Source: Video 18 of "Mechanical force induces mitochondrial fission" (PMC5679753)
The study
The authors ask how mitochondria in cultured human cells respond to mechanical stimulation, and study the division protein DRP1 and MFF, a mitochondrial membrane protein that recruits DRP1.

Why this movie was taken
It follows MFF in living U2OS cells without any applied mechanical stimulus. DRP1 is depleted by shRNA (puromycin-selected cells), and GFP-MFF is overexpressed to a high level. Colours given on the title card: magenta, mtBFP (mitochondrial matrix); green, GFP-MFF; red, mCherry-Fis1TM (outer mitochondrial membrane, OMM). Magenta and green overlap looks white. The file opens with a card reading "Example 1", so there may be several examples; the last frame is a single panel in magenta and green, and where the red channel is shown is unsure. White arrowheads mark places chosen by the authors. Time-lapse; the clock in the last frame reads 30:00 (probably min:s); the frame interval is not stated. Scale bar 10 µm in the last frame.

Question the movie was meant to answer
How is overexpressed MFF distributed along mitochondria, and how do the matrix and outer-membrane signals compare with it over time?

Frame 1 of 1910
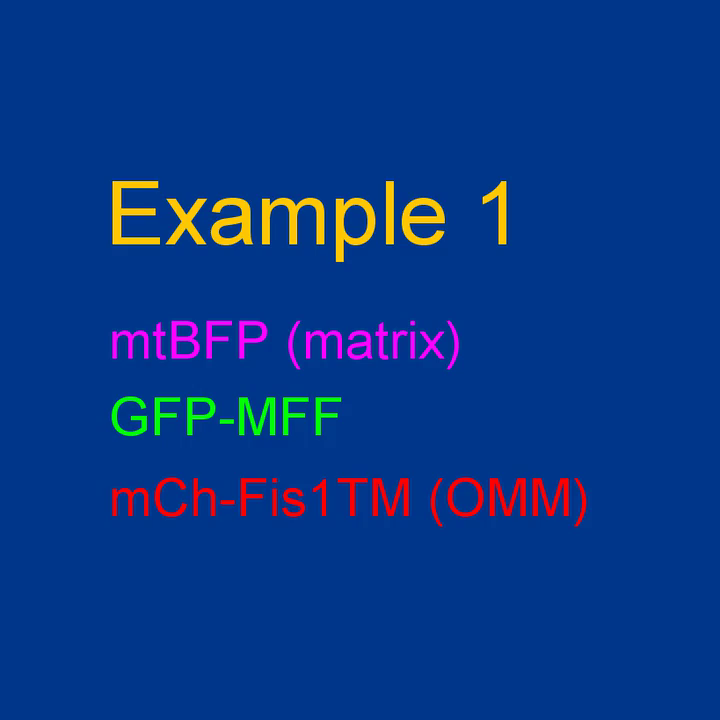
The system is the mitochondrial network of human U2OS cells, in which each tubule has an outer membrane wrapped around an inner membrane and matrix. From other work, tubules divide when DRP1, a cytosolic dynamin-family GTPase, is recruited by outer-membrane receptors such as MFF, assembles around a narrowed site and constricts it. ER contacts and actin often help narrow the tubule first, and fusion rejoins the pieces. Here shRNA depletes DRP1 while GFP-MFF is overexpressed, so the receptor is abundant but its main effector is scarce. Depletion usually leaves mitochondria long and interconnected, although residual DRP1 could still act.

The experiment asks whether MFF spreads evenly or gathers at particular sites, and what the tubule does there without applied force. mtBFP reports matrix content and should dim where a tubule narrows. mCherry-Fis1TM, probably just the Fis1 membrane anchor, serves as a general outer-membrane reference. MFF rising above that reference would indicate selective enrichment rather than extra membrane, and a coincident matrix dip would suggest constriction.

The state of the mitochondria is still unknown: this frame is only a title card naming the three markers, with no cell in view, so neither network shape nor MFF distribution can be judged yet.

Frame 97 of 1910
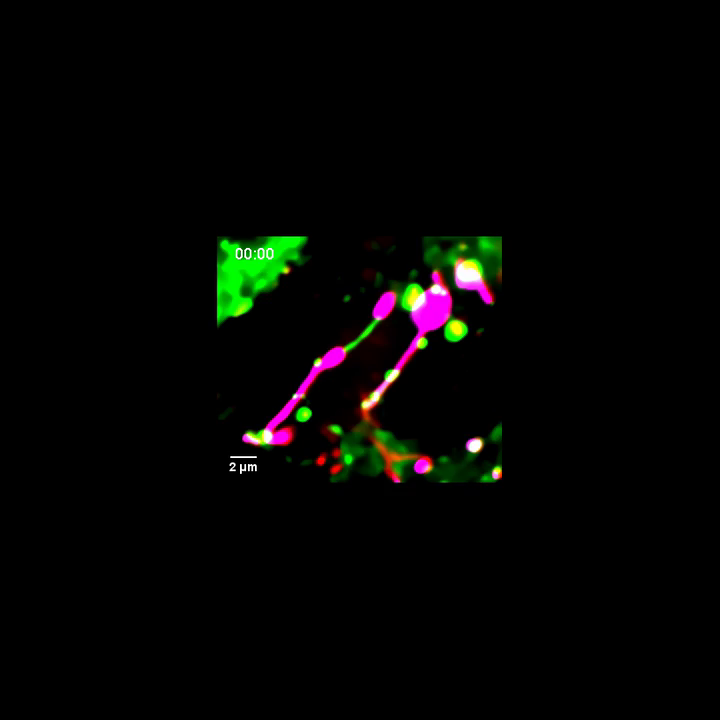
The mitochondria are already uneven at the clock's 00:00: matrix-filled segments alternate with narrow ones, and MFF is concentrated rather than spread evenly. In the left mitochondrion, two mtBFP-filled swellings are joined by a thread about 3.3 µm long that carries strong GFP-MFF, with mtBFP and mCherry-Fis1TM barely detectable. That suggests a thin membrane bridge, largely emptied of matrix, in which MFF is enriched beyond the general OMM marker. Because the swellings still seem linked, this may be constriction stalled before scission for lack of DRP1, but one time point cannot show how it formed.

The neighbouring mitochondrion carries MFF spots along its shaft and ends in a bulb about 3 µm wide, like those known from DRP1-deficient cells. Yet a branched stretch below it has Fis1TM with little matrix or MFF, so low matrix alone does not predict MFF. The round MFF bodies lacking mtBFP are about 0.8–1.7 µm wide, and the largest also hold Fis1TM in their centres. Both proteins can also reside on peroxisomes, but the larger bodies seem big for peroxisomes or budded vesicles even allowing for display saturation, so some may be matrix-free pieces of mitochondrial outer membrane. The broad MFF patches may be mistargeted protein in ER.

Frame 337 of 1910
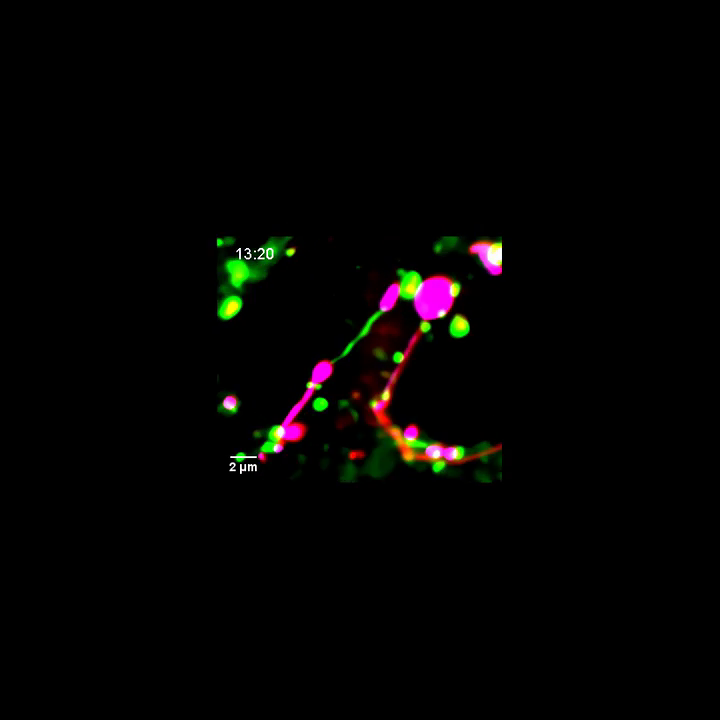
The mitochondria remodel without visibly dividing: matrix-poor stretches grow while matrix stays in swellings. In the left mitochondrion, the MFF-rich thread lengthens from about 3.3 to 5.6 µm as the lower swelling retreats and the mtBFP-filled segment behind it shortens from about 9 to 7 µm. The upper swelling barely moves relative to the neighbouring bulb, so matrix is probably withdrawing from the tubule, perhaps with some stretching of the bridge. MFF stays along the thread, thinning toward the lower swelling, and no break appears in 13 minutes. That supports the idea of narrowing without scission while DRP1 is scarce.

The neighbour's shaft steadily loses mtBFP, most of it after about 04:30, leaving Fis1TM dominant, while its bulb stays matrix-filled. Matrix may have drained into the bulb; bleaching could contribute, as the saturated bulb would hide modest dimming. MFF remains in discrete spots on this shaft instead of coating it, so matrix loss alone does not make MFF spread. The MFF bodies beside the bulb persist, suggesting stable association or tethering. From about 06:10 further MFF bodies and a diffuse Fis1TM haze collect between the two mitochondria, probably membrane moving in or coming into focus.

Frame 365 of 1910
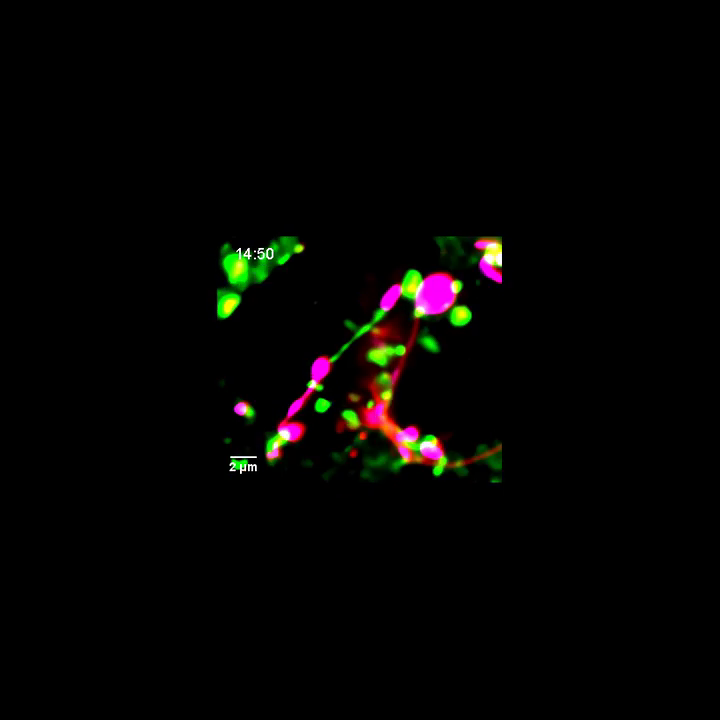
The left mitochondrion is now pearling: its lower segment, an almost continuous matrix-filled tube 90 seconds ago, is drawn into a spindle-shaped bead linked to the lower swelling by a narrower neck. mtBFP falls in the necks while Fis1TM remains visible, so the outer membrane still appears continuous and matrix has probably shifted into the beads. Such beading is known in other cells as spontaneous constriction of the inner compartment, which becomes more frequent when DRP1 is inhibited and does not need it (PMC5472732). MFF sits as a pair of spots where the upper neck leaves the swelling, already there before it narrowed, and as a patch where the lower neck meets the end swelling. It marks the edges of the necks but does not coat them, so thinning need not bring immediate MFF spreading. By contrast, the older bridge keeps its MFF at about the same length and does not visibly break, consistent with slow or blocked scission when DRP1 is scarce.

The neighbour's shaft thins and carries almost no mtBFP, while matrix and Fis1TM signal grow at its bend. Matrix may be moving there, but the haze and MFF bodies already present nearby also brighten, so material moving into focus could contribute. The bulb remains attached and matrix-filled.

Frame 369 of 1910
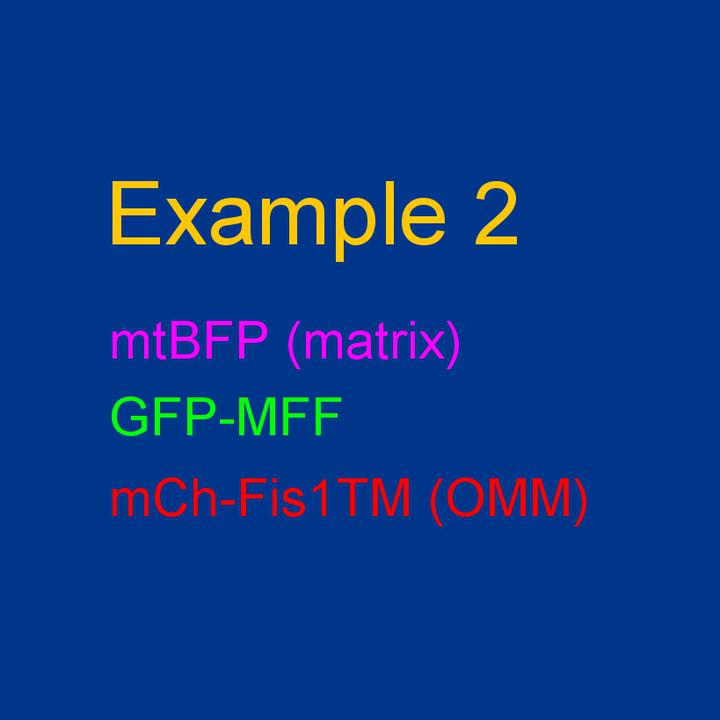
No mitochondria are visible now: a title card introduces Example 2, with the same three markers, so the change of scene is not a biological event. The first example was last seen at 14:50 with its MFF-rich bridge apparently still joining two matrix-filled swellings. Whether that bridge later broke, refilled with matrix or stayed stalled is therefore unknown.

The second example can test which features recur. If MFF again outlines matrix-poor threads while Fis1TM stays weak there, selective enrichment of MFF on narrow membrane becomes more likely than a peculiarity of one mitochondrion. If matrix-poor tubules instead carry mainly Fis1TM, as the neighbour's shaft did, then narrowing and MFF accumulation are separable. Seeing MFF gather before mtBFP falls would fit a role in constriction, though order alone would not prove it; the reverse order would suggest that MFF collects on tubules already thinned.

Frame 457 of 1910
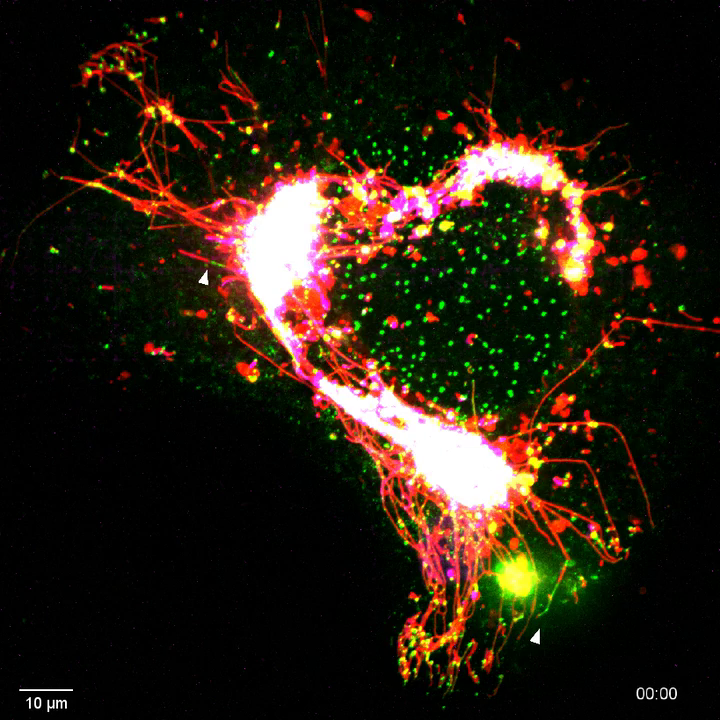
The second cell, now at its own 00:00, shows mitochondria gathered into dense masses, probably around the nucleus, with long thin tubules reaching outward. Blocking DRP1 often clusters and elongates mitochondria (PMC4626845), but the DRP1-knockout cell in another movie of this study tangles less compactly, so the overexpressed membrane proteins may add to the clumping here. The masses are saturated, so the markers cannot be compared there. In the outlying tubules Fis1TM dominates and mtBFP is mostly weak, as in the first example's neighbouring shaft, so outer membrane extends where little matrix is detectable.

MFF mostly forms spots along these tubules and at their junctions. At both arrowheads, however, short tubule segments carry more MFF relative to Fis1TM, which again suggests selective enrichment, though whether constriction causes it remains unknown. Numerous separate MFF dots over the presumed nuclear region lack both mtBFP and Fis1TM. Native MFF is known on peroxisomes (PMC3798195), and the dots' number and scatter fit peroxisomes above or below the nucleus. Yet they are mostly round, whereas DRP1 knockdown usually elongates peroxisomes (PMC9221819), so without a peroxisomal marker this is only the likeliest reading.

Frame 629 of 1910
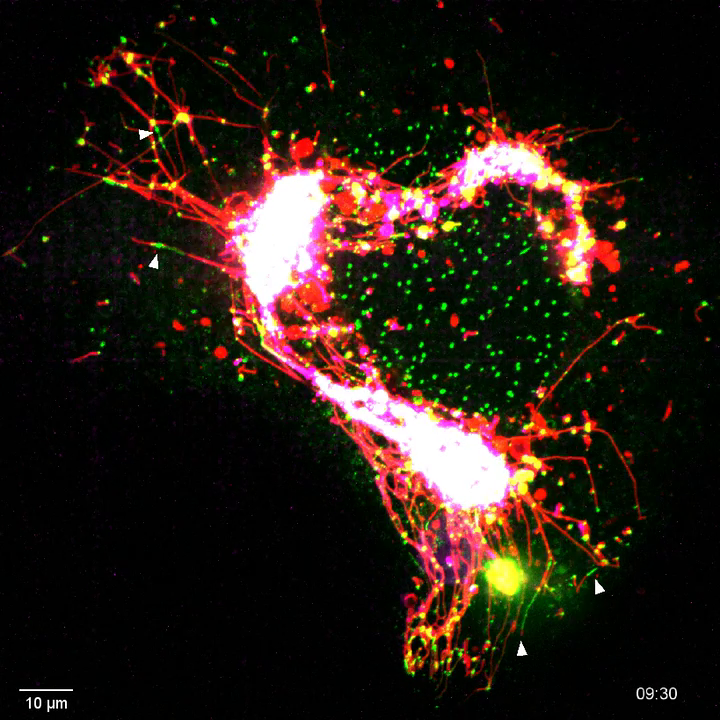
A peripheral mitochondrion seems to be drawn outward from the left-hand mass, stretching an MFF-rich segment behind its leading piece. Its tip advances about 9 µm, and the MFF segment lengthens from 3–4 µm to roughly 8 µm by 05:50, then shortens to about 6 µm. Fis1TM and mtBFP are weak there but remain on both flanks, so MFF is enriched relative to the general outer-membrane marker, as on the bridge in Example 1. Motors pulling on microtubules probably supply the tension. MFF marked the segment before most of the elongation, so stretching may extend an enriched domain instead of initiating it. By 09:30 Fis1TM reaches farther out from the mass and the MFF is mostly distal, suggesting membrane flow or domain sliding. No clear scission is visible on this tubule, though weak Fis1TM makes continuity hard to judge.

The lower MFF-rich segment persists, and others are marked in the upper-left network from 02:40 and near the lower-right margin from 04:30. The last one behaves differently: it first joins a short Fis1TM piece to its parent mitochondrion, but from about 07:30 a gap opens at its inner end and reaches about 0.8 µm by 09:45, leaving the MFF on the outer piece. This may be scission by residual DRP1 at the edge of an MFF domain, or the parting of two pieces in contact.

The dots over the presumed nucleus stay separate and scattered.

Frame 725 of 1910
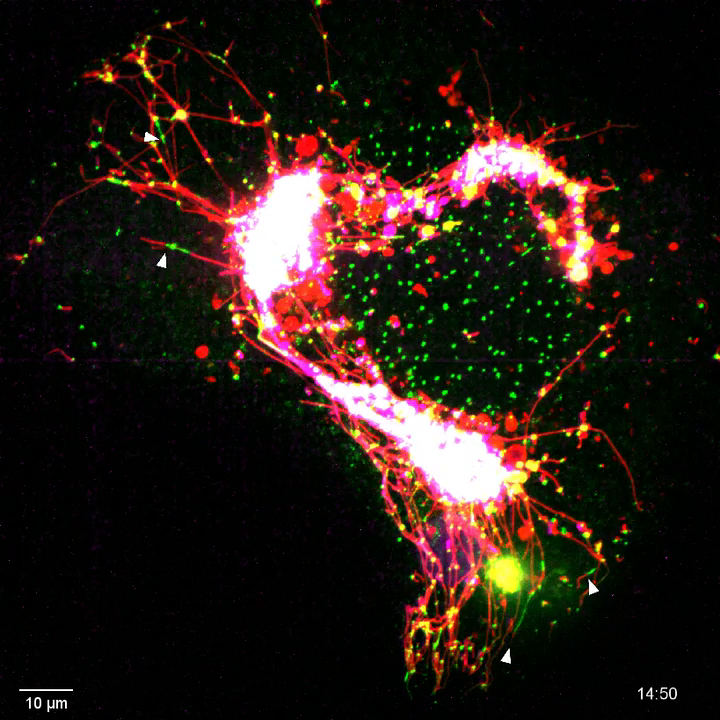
The peripheral mitochondrion beside the left-hand mass has stopped lengthening and settles back: its leading tip retreats about 2 µm, and the MFF-rich segment moves inward with it, now about 5 µm long between Fis1TM-marked flanks. Outward pull has probably eased, so the tubule shortens as one unit. The joint movement suggests that the two sides remain connected and that MFF forms a stable domain carried with the membrane, though coordinated motion cannot exclude separate pieces. No scission is visible there.

The marked MFF segments in the upper-left network and at the lower margin also persist while their tubules bend and shift, which fits receptor-rich sites that rarely complete division while DRP1 is scarce. Near the lower-right margin, however, the piece with an MFF-rich end stays apart from its parent. The gap widens to about 1.2–1.4 µm after 13:00, and the two move independently, so a real separation is more likely than a thin, unseen link. MFF-rich membrane is therefore not always protected from parting.

The MFF dots over the presumed nucleus hardly move, shifting about 0.5 µm in five minutes, and remain mostly round, with a few short rods. Peroxisomes often stay put, but the lack of elongation still needs explaining; residual DRP1 may suffice for them.

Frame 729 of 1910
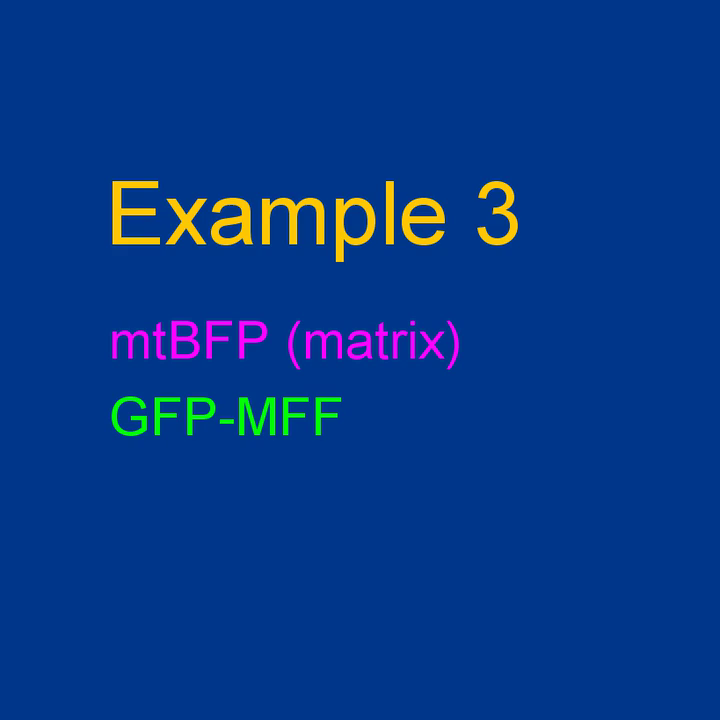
No mitochondria are in view: a title card introduces Example 3, so this is a change of scene. The second cell was last seen at 14:50 with most of its MFF-rich tubule segments still in place and one lying on a piece that had parted from its mitochondrion, leaving their later fate unknown.

Only mtBFP and GFP-MFF are listed for the new example, which changes what it can show. Without Fis1TM as an outer-membrane reference, MFF enrichment on a narrow tubule must be judged indirectly, for instance against matrix-filled segments, which must also be wrapped in outer membrane. A gap in mtBFP would show where matrix is scarce, but MFF alone would have to trace the membrane across it.

The omission may also act as a control. Tail-anchored proteins such as Fis1TM, when overexpressed, can crowd the outer membrane and might contribute to the clumping and matrix-poor tubules. If the new cell lacks Fis1TM and still forms MFF-rich, matrix-poor segments, that marker is not required for them.

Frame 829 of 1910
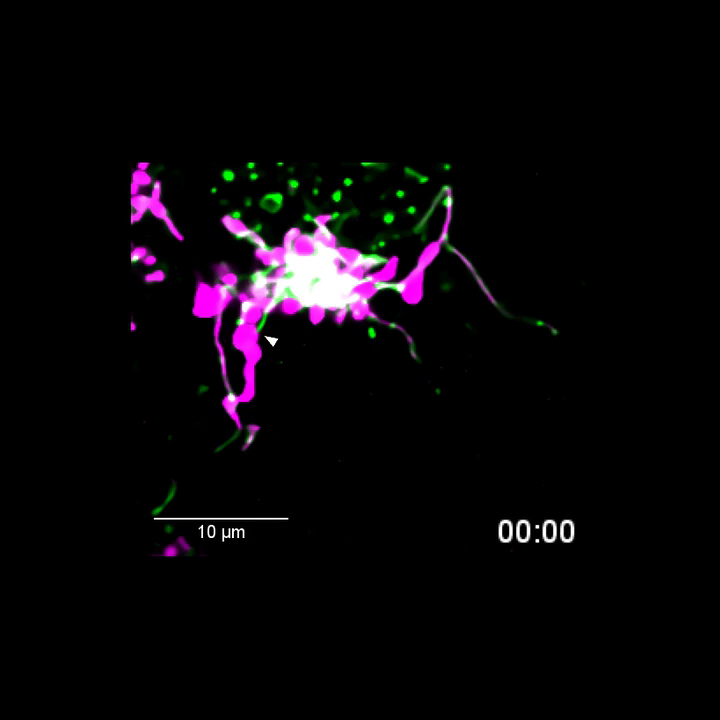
The third cell's mitochondria also form a dense mass, with swollen, matrix-filled segments beside thin, MFF-rich, matrix-poor ones. The arrowhead marks an MFF thread about 2 µm long between the mass and a beaded mtBFP-filled tubule, and faint MFF extensions continue past where matrix ends, at the lower tip and on the upper right limb. Farther out beyond the lower tip lies a separate curved MFF rod about 3 µm long with no mtBFP along it. If Fis1TM was not expressed here, it is not needed for these shapes, though the card says only which markers are shown.

The swellings help replace the missing reference: they must be wrapped in outer membrane yet show little MFF, so MFF is probably enriched on narrow membrane, beyond simply tracing it. Thin tubules that still hold mtBFP carry patchy MFF, so thinness alone does not concentrate it.

Matrix-free MFF dots again lie beside the mass. One ring about 1.5 µm across is large for a peroxisome, so these bodies may be mixed. One time point cannot show how any of this formed.

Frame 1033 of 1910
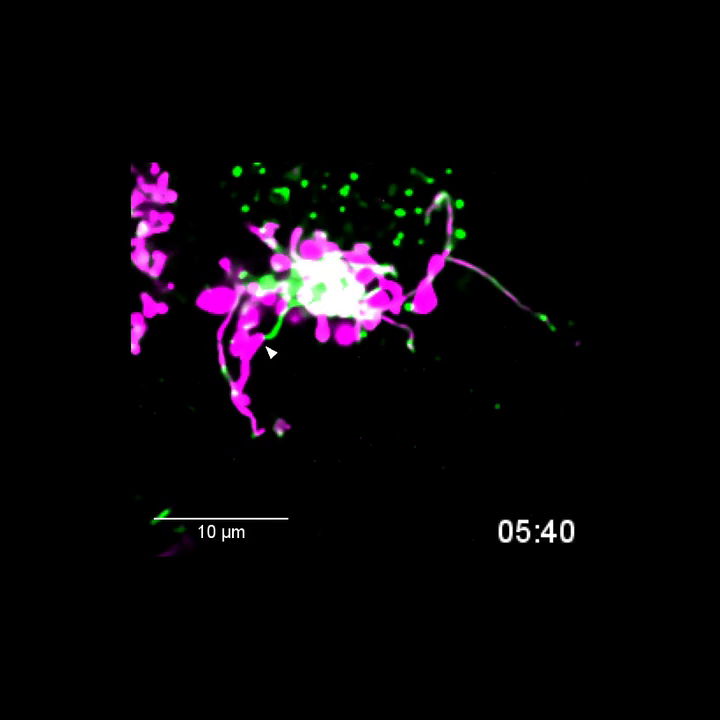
The MFF-rich thread at the arrowhead persists but its hold on the beaded mitochondrion is intermittent. Its lower end touches the swelling until about 02:30, then ends about 0.6–0.8 µm short of it, bending and briefly forking, until contact returns by 04:13. By 05:40 the swelling sends out a matrix-filled point to meet it, as if under tension, and the thread reaches about 3 µm while mtBFP stays weak along it. Either a link too thin to see survived, or the thread is a free-ended tubule that detaches and reattaches; contact without membrane continuity also remains possible.

Elsewhere the matrix-poor state reverses. Within half a minute the faint MFF extension at the lower tip gains mtBFP, while it lengthens from about 2.5 to 4 µm by 01:45, then it folds and shortens into a matrix-filled hook. Matrix probably followed the membrane out, so such narrow regions are not all committed to division. Below the mass, a matrix-filled bulb moves outward from about 01:40 and returns by 04:00, joined to the mass by a thin stalk that still carries dim mtBFP, which fits a flexible connection better than scission.

The separate MFF dots persist, still unidentified.

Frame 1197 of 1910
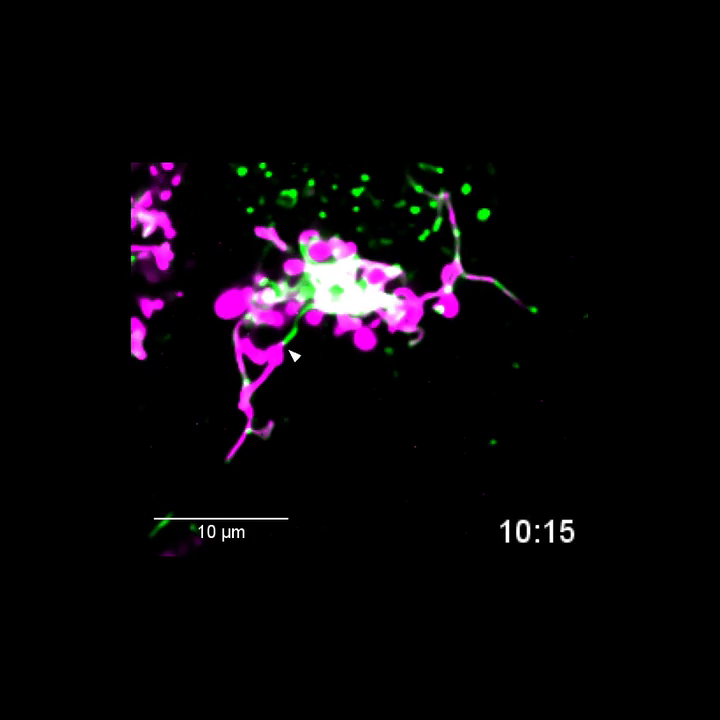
The MFF-rich bridge at the arrowhead now behaves as a stable link: it stays about 3 µm long with little mtBFP as the swelling shifts, and the swelling's matrix-filled point keeps meeting its end. This joint movement makes a real connection more likely than it looked earlier and extends the run of MFF enrichment without visible scission. The swelling itself is drawn out into thinner limbs around an open loop, so matrix-filled membrane is still being remodelled.

At the lower tip, a small piece still apart at 06:20 comes into line with the hook by 06:40 and stays joined, with MFF at the junction. Fusion is possible, but its mtBFP stays dimmer than the tubule's for three minutes, so matrix mixing is not shown. From about 08:50 a matrix-filled branch grows out there, reaching about 2.5–3 µm, probably pulled by motors.

The long peripheral tubule recoils from about 9 to 6 µm between 07:55 and 08:40. Its MFF-rich tip, which also holds some mtBFP, hangs on a thin, dim neck just before but stays attached, which fits release of tension more than scission.

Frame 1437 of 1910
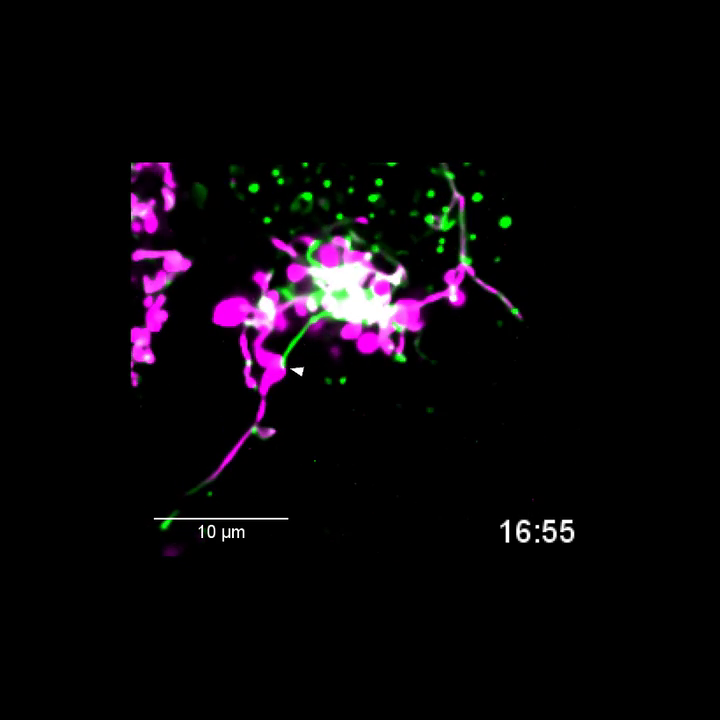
The MFF-rich bridge is being stretched and still does not visibly break: it lengthens from about 3.3 to 4.7 µm, mainly between 12:20 and 13:20, as the swelling at its lower end shifts away from the mass. MFF lines its whole length while mtBFP stays low, so tension probably extends a domain already rich in MFF. The swelling gathers into a compact bulb by 12:25, then pearls into beads with narrow necks, showing that matrix redistributes beside a stable bridge.

The lower branch keeps growing, from about 3 to 7 µm. From about 13:00 its leading edge carries faint MFF without detectable mtBFP, reaching 2 µm by 14:40. Membrane is probably pulled out faster than matrix follows, so a matrix-poor state can arise by extension as well as constriction.

An MFF focus marks the point where the loop's left limb meets the beaded tubule, and the limb parts there about 15:40, keeping the focus on its end. It touches again from 16:20 to 16:45 and is apart at 16:53. In the same half minute the beaded tubule shows a gap about 1 µm long, with neither marker detectable, from 16:33 to 16:47, then is continuous again with a thin neck. Residual DRP1 could cut such sites and fusion restore them, but a neck stretched below detection, or overlapping tubules, would look the same.

